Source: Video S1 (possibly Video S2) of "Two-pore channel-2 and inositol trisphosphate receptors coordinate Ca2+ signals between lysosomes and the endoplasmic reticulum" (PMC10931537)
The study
The authors use cell-permeable agonists of the lysosomal channel TPC2 in cultured cells, and test how this channel and the IP3 receptors, calcium channels of the ER, influence cytosolic calcium.

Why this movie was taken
HEK-293 cells were stimulated with two TPC2 agonists together, TPC2-A1-N and TPC2-A1-P (30 µM each in the matching figure). The cells are wild-type if this is Video S1, or lack all three IP3 receptors if it is Video S2. Green is Cal520, a cytosolic calcium dye that brightens when calcium rises. Cells were also loaded with EGTA-AM, a slow calcium chelator. TIRF microscopy images only about the lowest 140 nm of the cell, at about 50 frames per second. Single panel; the printed clock runs from 0 to about 31 s. Agonist was added to the chamber; the moment of addition is not marked in the frames shown. Scale bar 10 µm.

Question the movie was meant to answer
Does calcium near the cell base change after TPC2 activation, and if so where, when and how widely?

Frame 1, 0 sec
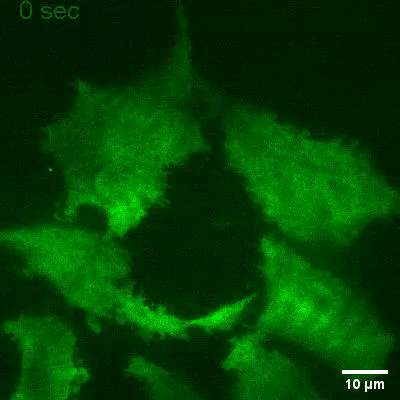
These HEK-293 cells hold calcium at roughly 100 nM in the cytosol (known from other work), while pumps and exchangers keep far more in the ER and lysosomes. TPC2 sits in the lysosomal membrane; in earlier studies TPC2-A1-N made it pass calcium readily, while TPC2-A1-P favoured sodium. Calcium leaving lysosomes could sensitise nearby IP3 receptors, which open when IP3 and calcium bind together, so the ER would amplify a small lysosomal signal. The experiment asks whether joint TPC2 activation does this. EGTA, being slow, should intercept calcium diffusing between release sites while sparing the signal close to open channels, favouring local puffs over cell-wide waves. If these cells lack IP3 receptors, any response would have to come without them.

The cells appear to be at rest, though one frame cannot prove it or show whether agonist has arrived. Several spread cells, with fine protrusions at their edges, surround a cell-free gap, and Cal520 gives moderate, diffuse signal across their bases without sharp puff-like spots. The brighter lower tip of the upper-left cell and the patches in the lower-right cell probably reflect closer contact with the glass or more dye, since Cal520 is not ratiometric; raised local calcium remains possible. Only change over time can separate these.

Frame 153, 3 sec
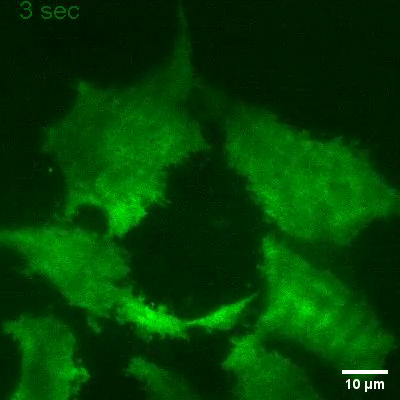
The first calcium rise appears in one cell. The lower-left cell brightens in the arm it extends along the gap, over several micrometres, having been steady until about 2.5 s. Its outline barely changes, so local calcium release explains this better than tighter contact with the glass. Calcium is probably leaving a cluster of channels near the cell base faster than EGTA can capture it. If these are wild-type cells, this would fit an IP3-receptor puff, perhaps primed by lysosomal calcium; in receptor-null cells, TPC2 itself or calcium entry would be more likely. One frame cannot show whether it will fade or spread.

The tapered segment beyond the narrow neck and the neighbouring cells do not brighten, so the response is not yet shared. The bright patches in the lower-right cell persist, favouring the contact-or-dye explanation. A "#" printed briefly near 2 s might mark agonist addition, but its meaning is not given, so cause remains unproven.

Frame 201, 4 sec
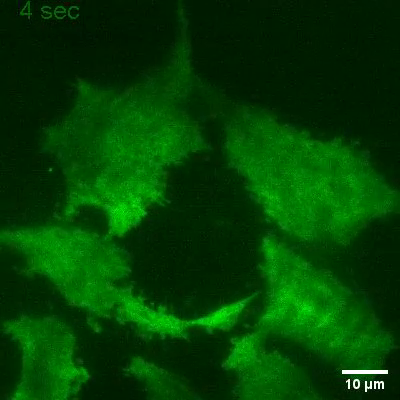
The calcium rise in the lower-left cell's arm ends almost as soon as it began. Cal520 there falls steeply within about 0.2 s and is close to the rest of the arm within roughly half a second, while the cell outline stays put. The release channels have probably closed, leaving the calcium to diffuse away into EGTA and other buffers; pumps would restore the stores more slowly.

The signal fades in place. The cell body, the segment beyond the neck and the neighbouring cells do not brighten in turn, so the release did not recruit a wave. That answers the earlier question of fading or spreading, and is what EGTA should favour. Such a short, self-limiting event resembles IP3-receptor puffs known from other work, which leans towards wild-type cells, but a brief burst of TPC2 release or calcium entry is not excluded. One event also cannot be separated from spontaneous activity.

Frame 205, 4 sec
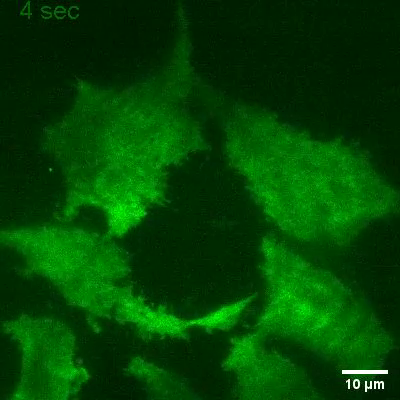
The lower-left cell's release site is quiet, and no cell opens a new one in this short interval. What changes is the whole field: within about 0.06 s, at clock 4 s, most cells and the empty glass between them brighten by a similar small amount. Calcium cannot light cell-free glass, so this step is not a shared cytosolic rise. The lower tip of the upper-left cell gains more than the rest and the bright patches in the lower-right cell dim slightly, which fits a small shift in focus or illumination.

The disturbance may be the agonist entering the chamber. In an earlier study with the same agonists, dye and frame rate, about 200 frames (4 s) of baseline preceded direct addition (PMC9346130), and this step falls there. The "#" near 2 s is the rival candidate. If addition is now, the arm's release at 3 s came before it and was spontaneous. From here, a release has to stand out against its own surroundings, since absolute brightness has shifted.

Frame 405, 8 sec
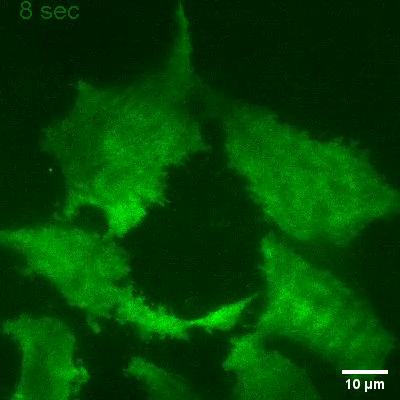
The upper-left cell opens a release site of its own. From about 6.8 s Cal520 rises in a spot about 3 µm across, well inside that cell's base, peaks roughly a third above its surroundings near 7.1 s, and loses most of that by 7.5 s while staying slightly raised. The nearest cell edge does not move, so clustered channels opening is the likely cause, and the residue suggests that a few keep flickering open.

Two other places respond. The lower-left cell's body flashes near 5.9 s for no more than about 0.1 s, while its earlier arm site stays silent. The upper-left cell's thin upward process then brightens by more than half along at least 10 µm, peaking near 7.8 s and still bright as this interval closes. So abrupt a rise favours calcium, which climbs steeply in so little cytosol, though a dip of the process toward the glass is possible. Each site acts alone: no signal travels between them, as EGTA should ensure. This fits IP3-receptor puffs or the similar local events that TPC2 agonists evoke in wild-type HEK cells (PMC9346130).

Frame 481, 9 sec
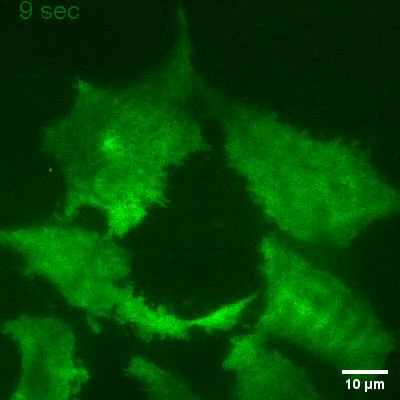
The upper-left cell now fires repeatedly from one place. The interior site that opened near 7 s flashes at 8.1 s, gives a longer release peaking near 8.8 s, about 40% above its surroundings, dips, and climbs again from 9.3 s. Between these peaks it does not quite return to its earlier level. Such quick reopening means that the channels recover within a fraction of a second and the store behind them is not exhausted. A fixed, re-firing site fits IP3-receptor clusters, whose puff sites stay put for minutes in HEK cells (PMC5702060), though a stationary TPC2-bearing lysosome or a calcium entry site could also do this.

A third cell joins in. The lower-right cell flickers for about 0.65 s, from 8.4 to 9.0 s, at one spot 3–4 µm wide, away from its constantly bright patches. Its rise of about 25% stays there. The upper-left cell's upward process has dimmed by about 8.3 s, so its brightening was a transient and not a lasting change of contact. Sites in separate cells firing close in time could share a stimulus, but chance overlap is possible, and nothing spreads between them.

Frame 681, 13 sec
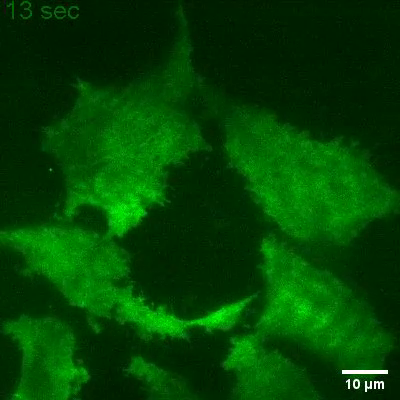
The upper-left cell's interior site reaches its strongest release and then pauses. Cal520 peaks near 9.7 s about two thirds above its surroundings, over almost 4 µm, and flickers on until about 10.7 s. Counting from its first opening, the site has stayed intermittently active for nearly 4 s, longer than a single puff, so its channels probably reopened many times or several close clusters took turns. Two silent seconds follow, and it fires again at 12.8–13.1 s with a clear spot about 3 µm across. The pause was therefore not lasting depletion; calcium-dependent inhibition, partial refilling or chance could each explain it.

The same cell has other sites. Its pointed upper-left corner, 14 µm away, rises by about half for 0.2 s near 10.2 s, and a small spot on the edge beside the base of the upward process brightens near 12.4 s. The neighbours show at most faint flickers. This cell is the most active in view, yet each release stays within a few micrometres, which suggests that EGTA still keeps the sites uncoupled.

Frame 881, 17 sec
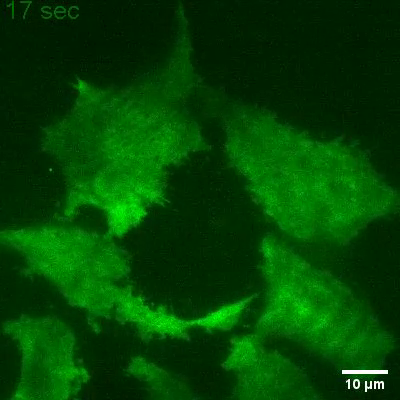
The upper-left cell switches to a second interior site. Three releases come from one spot 2–2.5 µm across, about 8.5 µm from the first site: a weak one near 14.7 s, a strong one near 15.1 s, over 70% above its surroundings, and a last one near 15.6 s. The first site is silent meanwhile. The strong event matches the earlier site's peak in brightness but is narrower and shorter, so it probably involves a smaller cluster or a briefer opening. Separate clusters with their own cycles fit IP3-receptor puff sites; separate TPC2-bearing lysosomes would fit too.

The lower-left cell fires independently near 14.8 s, in its body, by about 30% for roughly 0.1 s. At the end of the interval the upper-left cell's pointed corner, which had only flickered weakly, nearly doubles within about 0.06 s at 17.1 s. A jump that fast at an almost fixed outline favours calcium release or entry over slow settling onto the glass. A narrow corner holds little cytosol, so a small flux would raise calcium there strongly.

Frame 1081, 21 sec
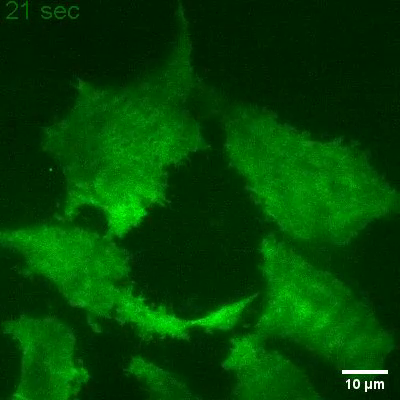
The upper-left cell's pointed corner is a recurring calcium site. The flare that began near 17.1 s fades by about 17.8 s, and after a rest the corner nearly doubles again from 19.5 to 20.1 s, with its fine protrusions lighting up, before returning to base by 20.4 s. Two rises and falls at an almost fixed outline make calcium likelier than contact, although a quick dip of the thin edge toward the glass is not excluded. An IP3-receptor cluster on ER reaching the edge, a peripheral TPC2-bearing lysosome or calcium entry could supply it. Both interior sites of this cell are silent.

The lower-left cell becomes active too. Its body flashes near 18.7 s and again at the same place near 21.1 s, its arm fires near 19.3 s about 6.5 µm farther toward the neck than the release at 3 s, and a new place in the body, close to the upper-left cell, flickers from about 19.3 s. These rises, 15–30% over about 3 µm, mostly last a tenth of a second or less. Two cells now fire from several places each, but their sites are not visibly linked by a wave.

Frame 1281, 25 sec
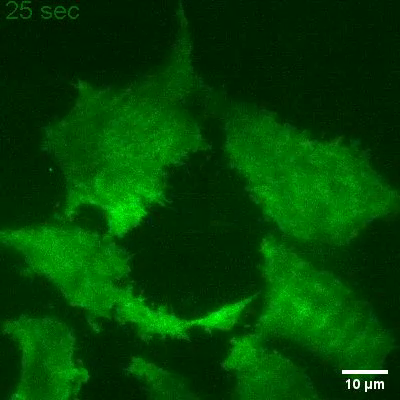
Release activity moves mainly to the lower-left cell. One body site, near the border with the upper-left cell, fires at about 21.5, 22.7 and 24.0 s, each time by 25–30% over 2.5–3 µm and for roughly 0.1 s. Another body site about 8 µm away gives two weaker events near 23.4 and 23.8 s. Repeats about 1.2 s apart from one place suggest a cluster that recovers between openings. IP3-receptor clusters re-fire in this way in other work; a stationary lysosome with TPC2 is the alternative.

The upper-left cell's interior sites and corner are silent. A spot less than 2 µm wide beside the base of its upward process nearly doubles at 21.4 s and is gone by 21.7 s. It seems to sit on a fine protrusion, where a brief calcium rise or a touch of membrane on the glass could look alike. The right-hand and lower-right cells stay level, and no cell climbs slowly, so the releases have not yet added up to a sustained rise near the base. The stimulus evidently has not faded from the lower-left cell, if these events are agonist-driven at all.

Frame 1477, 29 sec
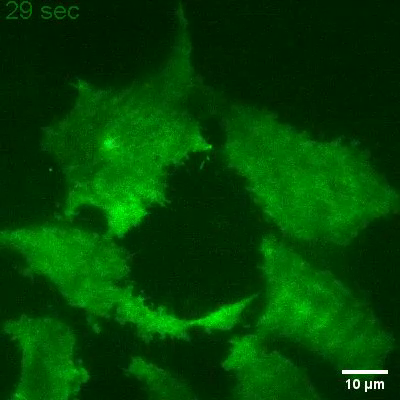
The upper-left cell becomes active in four places within about a second and a half, and one of them does not switch off. At 27.4 s its corner and second interior site rise together; the corner flickers until about 28.5 s. The first interior site then flares near 29.0 s over about 3 µm, its first clear firing in almost 16 s, so the cluster had persisted while silent.

The point facing the gap behaves differently. It begins to brighten near 27.9 s, triples above background within about a second and stays high, while fine processes appear just beyond it. From about 28.1 s the cytosol 8 µm inward also brightens, reaching roughly 15% by 29 s, and the rest of the cell base starts to follow faintly. Sustained calcium entry or release at the point, spreading inward, would explain this; membrane settling onto the glass could explain the point and processes but less easily the inward spread.

The lower-left cell keeps firing separately, in its body and arm near 25.8–26 s and in its body near 27.8 s. The right-hand and lower-right cells stay quiet.

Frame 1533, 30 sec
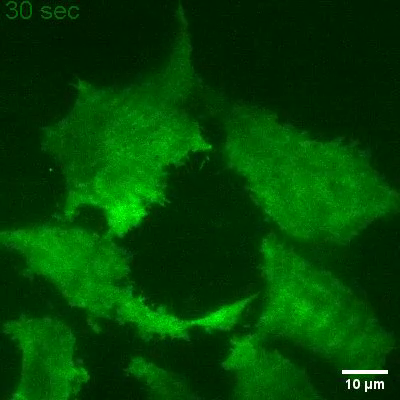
The upper-left cell passes from local release toward a cell-wide rise. Its interior site shuts off within about 0.15 s, as a puff would, but Cal520 across the rest of the base climbs steadily. Background-corrected, the body, left lobe and upward process are each about 8–10% brighter by 30 s, and the region nearest the gap-facing point about 20%. The point itself stays bright, and the fine processes beyond it remain visible.

The rise started at the point and reached the far lobe about 1.5 s later, which suggests calcium entering or being released there and spreading, perhaps aided by diffuse release from the ER. A single interior puff is too small and short to account for it. The cell outline hardly moves and the cell-free glass keeps the same brightness, so neither spreading nor lamp drift explains the change; a slight sinking of the whole cell base toward the glass is not fully excluded.

The lower-left cell fires once more in its body near 29.8 s, without any wider rise. The right-hand and lower-right cells stay level, so the climb belongs to one cell.

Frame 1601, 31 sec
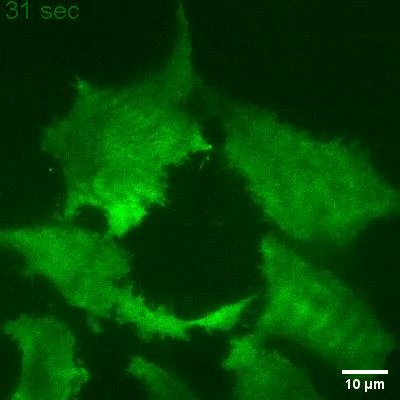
The upper-left cell ends the movie with calcium probably still rising across its whole base. Cal520 is now 12–20% above its level at 27 s in the body, left lobe, lower tip and upward process, and higher near the gap-facing point. The first interior site flickers several times between 30.3 and 31.2 s on top of this climb, so its channels are still able to open. Such a pairing of local puffs with a slow, diffuse rise is known from IP3-evoked global signals in HEK cells (PMC7253181), and combined TPC2 agonists evoke global calcium signals in HeLa cells (PMC9346130). Here, release or entry has probably outrun EGTA and the pumps in this one cell. A gradual approach of its base to the glass remains a weaker alternative, since the outline hardly changes and every region gains.

The other cells show no such rise. Over the 31 s, local releases appeared in three cells, most often in the upper-left and lower-left ones, and one cell turned local release into a cell-wide climb. Without a labelled addition time or an untreated control, the movie cannot prove that agonist caused either.

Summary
HEK-293 cells keep cytosolic calcium low and store it in the ER and lysosomes. TPC2 can release lysosomal calcium, which may sensitise nearby IP3 receptors (known from other work), while EGTA limits spread between release sites. Here, calcium first rose in brief, separate spots. The lower-left cell's arm flared near 3 s for about 0.1–0.2 s. The upper-left cell then fired in bursts from one interior site between 6.8 and 10.7 s and again near 12.9 s, from a second interior site near 15 s, and at its upper-left corner near 10.2, 17.3 and 19.5–20.1 s. The lower-right cell flickered at 8.4–9.0 s. The lower-left cell flashed repeatedly in its body and arm, mostly from 14.8 s onward. From about 27.9 s the upper-left cell brightened at its gap-facing point, and over the next three seconds across its whole base, by 12–20%, still climbing at the end. Channels probably opened in small clusters that EGTA kept apart, until in one cell release or entry outran buffering.

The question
The movie answers this largely for where, when and how widely. Calcium near the cell base changes locally, over 2–4 µm in most events, for about 0.1–0.5 s each, with bursts of up to 4 s at one site. Three cells respond clearly; the right-hand cell does not. Only the upper-left cell develops a sustained, cell-wide rise, after 28 s. Whether TPC2 activation caused this is not proven. No site fired in the 2 s before the "#", here or in three companion recordings carrying the same mark, which suggests that it marks the stimulus. The field-wide step in brightness at 4 s, which includes empty glass, is an optical or bath disturbance and could instead be the addition. There is no vehicle control, and TPC2-A1-N can also raise calcium in cells lacking TPCs (PMC12446622). Puff-like form does not identify the genotype: combined TPC2 agonists evoke such events in wild-type HEK cells (PMC9346130), and HEK cells without IP3 receptors gave no puffs to IP3 (PMC6127726). The movie leans towards wild-type cells (Video S1) without settling it.

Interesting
First, one cell went from local release to a cell-wide rise while its neighbours in the same bath did not. It was also the cell with the strongest and most numerous local releases, so more IP3, fuller stores or more TPC2 might tip it over. I am confident of the rise in Cal520 signal, fairly sure that it is calcium rather than the base nearing the glass. A membrane marker or a ratiometric dye would test that, and a longer recording would show whether other cells follow.

Second, the sites worked in bursts: the first interior site was active for nearly 4 s, paused, fired near 12.9 s, and returned near 29 s after about 16 s with no clear firing. I am sure of the re-firing at a fixed place, not of the cause. Labelled IP3 receptors and lysosomes in the same cell, with each channel blocked in turn, would show which one anchors the site.

Third, the cell-wide rise seems to begin at the gap-facing point, where fine processes appeared at the same time. Calcium entry at an edge could feed the rise and influence protrusion or adhesion; this link is a guess. Repeating the experiment without external calcium would separate entry from release.

